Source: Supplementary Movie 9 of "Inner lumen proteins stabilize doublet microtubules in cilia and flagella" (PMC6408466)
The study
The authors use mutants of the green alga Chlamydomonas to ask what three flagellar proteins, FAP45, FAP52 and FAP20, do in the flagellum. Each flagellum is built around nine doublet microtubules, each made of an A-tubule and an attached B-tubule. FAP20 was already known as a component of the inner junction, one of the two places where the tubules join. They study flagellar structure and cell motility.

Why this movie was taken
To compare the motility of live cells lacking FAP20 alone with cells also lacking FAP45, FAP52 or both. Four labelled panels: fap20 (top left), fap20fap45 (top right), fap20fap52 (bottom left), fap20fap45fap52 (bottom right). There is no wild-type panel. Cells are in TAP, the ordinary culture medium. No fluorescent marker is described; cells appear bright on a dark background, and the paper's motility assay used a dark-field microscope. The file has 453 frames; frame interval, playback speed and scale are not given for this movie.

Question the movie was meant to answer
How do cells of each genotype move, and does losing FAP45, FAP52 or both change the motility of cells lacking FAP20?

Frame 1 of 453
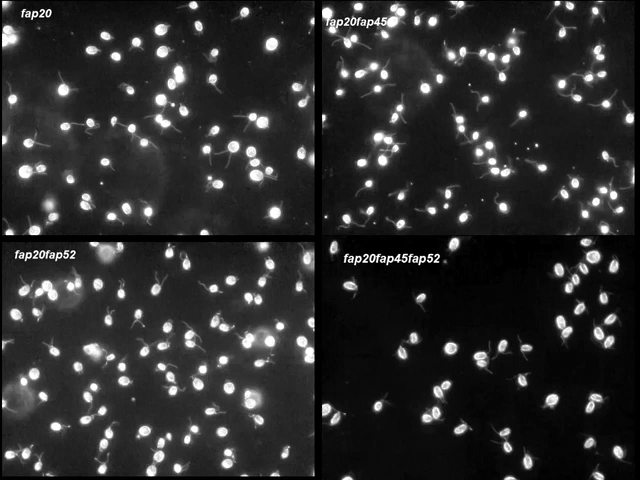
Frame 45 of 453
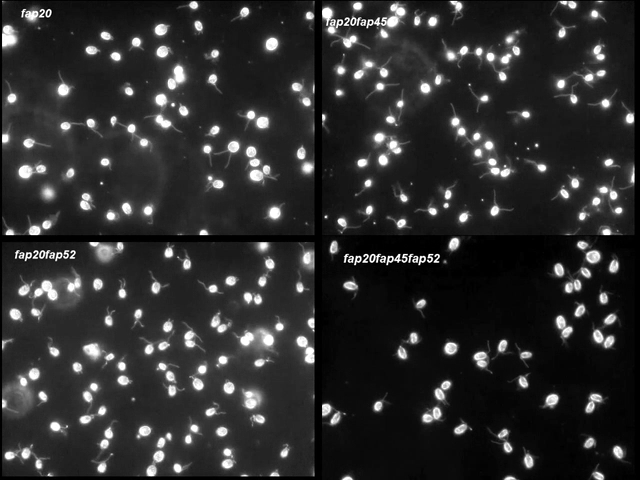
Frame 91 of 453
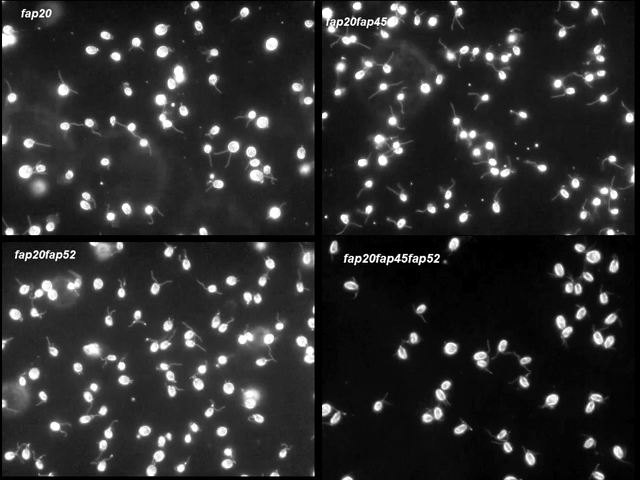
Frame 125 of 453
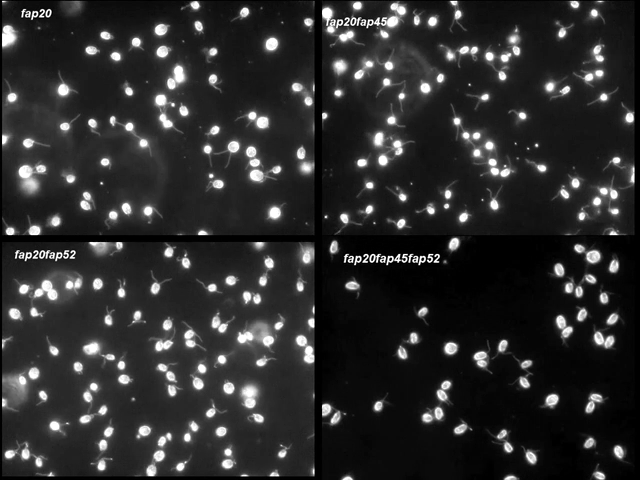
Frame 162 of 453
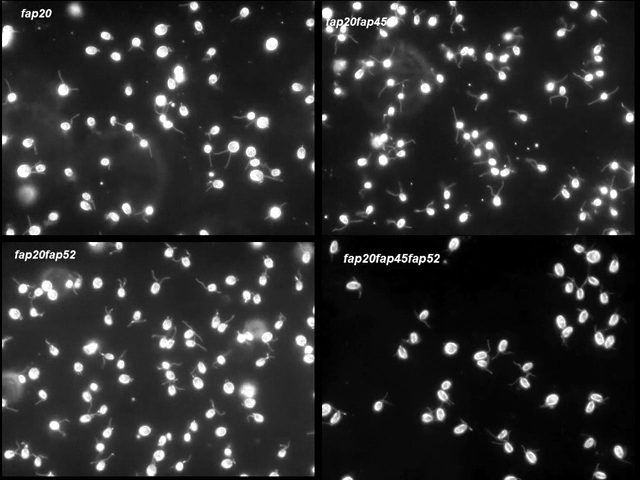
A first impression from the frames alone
A creeping cell reverses direction as its flagella go from a bent V to a flat opposed pair. Frames show this cell creeping about two body lengths one way until roughly frame 207-265, then more than one body length back toward its start while the flagella lie nearly opposed. Its close neighbour does not move during the return. Surface gliding in Chlamydomonas is known to be bidirectional and to depend on intraflagellar-transport dynein pulling on adhered membrane proteins. Inference: the reversal is a change in which flagellum pulls, so transport-based motility would be working on a doublet lacking FAP20 and FAP45. The notes describe the held posture and the later travel but not the reversal. A steady current does not explain it.

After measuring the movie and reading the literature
Mutant alga glides along glass and turns back
One algal cell lacking two flagellar proteins creeps one way irregularly and then slides smoothly back along its own outstretched, motionless flagella, and the return looks like the surface gliding already known in Chlamydomonas.

What cannot be tested comes first. The movie shows no intraflagellar transport, gives no frame rate and has no wild-type panel, so the motor behind this movement is inferred. Movies 1-4 contain no fap20 strains and were not scored for gliding.

Chlamydomonas can swim by beating its flagella or glide on glass with both flagella stuck down. The first reader picked out one fap20fap45 cell, of 47 tracked in that panel, that seemed to creep left and then come back.

The movement is real. The body travels 19.8 px (about 2.3 body lengths) left by frame 263, then 11 px (about 1.3) right by frame 453. Debris stays within 0.09 px and the median cell moves under half a pixel during the return, which excludes drift and current. The left neighbour is nearly still during the return, but the right neighbour moves, in another direction.

The two legs differ. The outbound leg is irregular: a flagellum touches the left neighbour, which jumps at the same time, the body swings, and the second flagellum appears on the opposite side at frames 136-144. Part of this run is faster than published mean gliding speeds if playback is real time. It cannot be called a glide throughout.

The return is clean. The flagella become straight at frames 221-241, shortly before the turn. The cell then moves steadily right, with no beating across sixteen consecutive frames. The leading flagellum keeps its length ahead of the body; the trailing one straightens with its tip fixed and is then carried along. A pushing, straightening flagellum explains the early part equally well, but not the later part. Scaled by published flagellar length, the mean speed is about 1.1 um/s at an assumed 30 fps, near known gliding; at 600 fps it would be far too fast.

Two other fap20fap45 cells reverse by a body length. One has opposed flagella but a curved path and touches other cells; the other was not inspected. Travel is commoner in this panel (13/47) than in the others (2/35, 1/60, 2/17), but that counts any travel in one field per strain.

Reversal of gliding is already documented with labelled IFT trains in other strains, and retrograde trains use the A-tubule. Searches of the source text and supplements found no gliding; they call the strain trembling.

Verdict: observation confirmed in one cell; gliding likely for the return, uncertain for the outbound leg; the motor untested. Only the genotype is new. Imaging IFT trains or blocking dynein-1b would decide.

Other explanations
1. Flow or stage drift (0.01). Against: debris <=0.09 px, median cell -0.45 px, neighbours move differently.
2. Trembling or weak beating drags the cell (0.08 for the return, about 0.5 for parts of the outbound). For: the paper calls this strain trembling; the outbound path is jerky with body swings. Against, for the return: flagella hold shape over 16 consecutive frames, though not every return frame was examined.
3. The left flagellum, held at its tip, straightens and pushes the body right (0.11 for the return). For: f263-371, tip fixed while the wave straightens. Against: after about f371 the tip itself travels right. This covers the early return as well as pulling does.
4. Contact with the left neighbour (0.25 contribution to the outbound only). For: contact at f84-116 while the neighbour jumps left. Against, for the return: no contact seen after about f262.

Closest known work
Nearest: PMC3679542 (opened by keyword passages): gliding and reversal in pf18 and IFT-GFP cells, driven by surface-tethered retrograde IFT trains; in 60% of 40 reversals one flagellum was lifted, in others paused trains accumulated in one flagellum. Same: leading flagellum in front, no beating needed, reversals. Differs: genotype, and IFT was imaged there. Left as new: only the genotype, in one cell with a clean return.
PMC11770126 (opened): retrograde trains on the A-tubule, anterograde on the B-tubule; gliding without FAP20/FAP45 is therefore unsurprising (inference).
PMC12021028 and PMC7759384 (abstracts only): flagellar adhesion and glycoproteins.
The 2014 fap20 paper (Yanagisawa et al., cited in the supplement; PMC4004598 from memory) could not be opened, so earlier mention of fap20 gliding is unknown.

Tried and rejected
Panel drift or current (debris and other cells); repeated frames (none; the one frame-difference spike seen in the first 40 frames, at f30, appears in all four panels, probably a codec keyframe); a clock from the flagellar flicker spectrum (no clean peak); the fap20 reversal as the same behaviour (trembling); a genotype difference in travel (one field per strain, not gliding-specific); Movies 1-4 as controls (no fap20 strains; not scored).

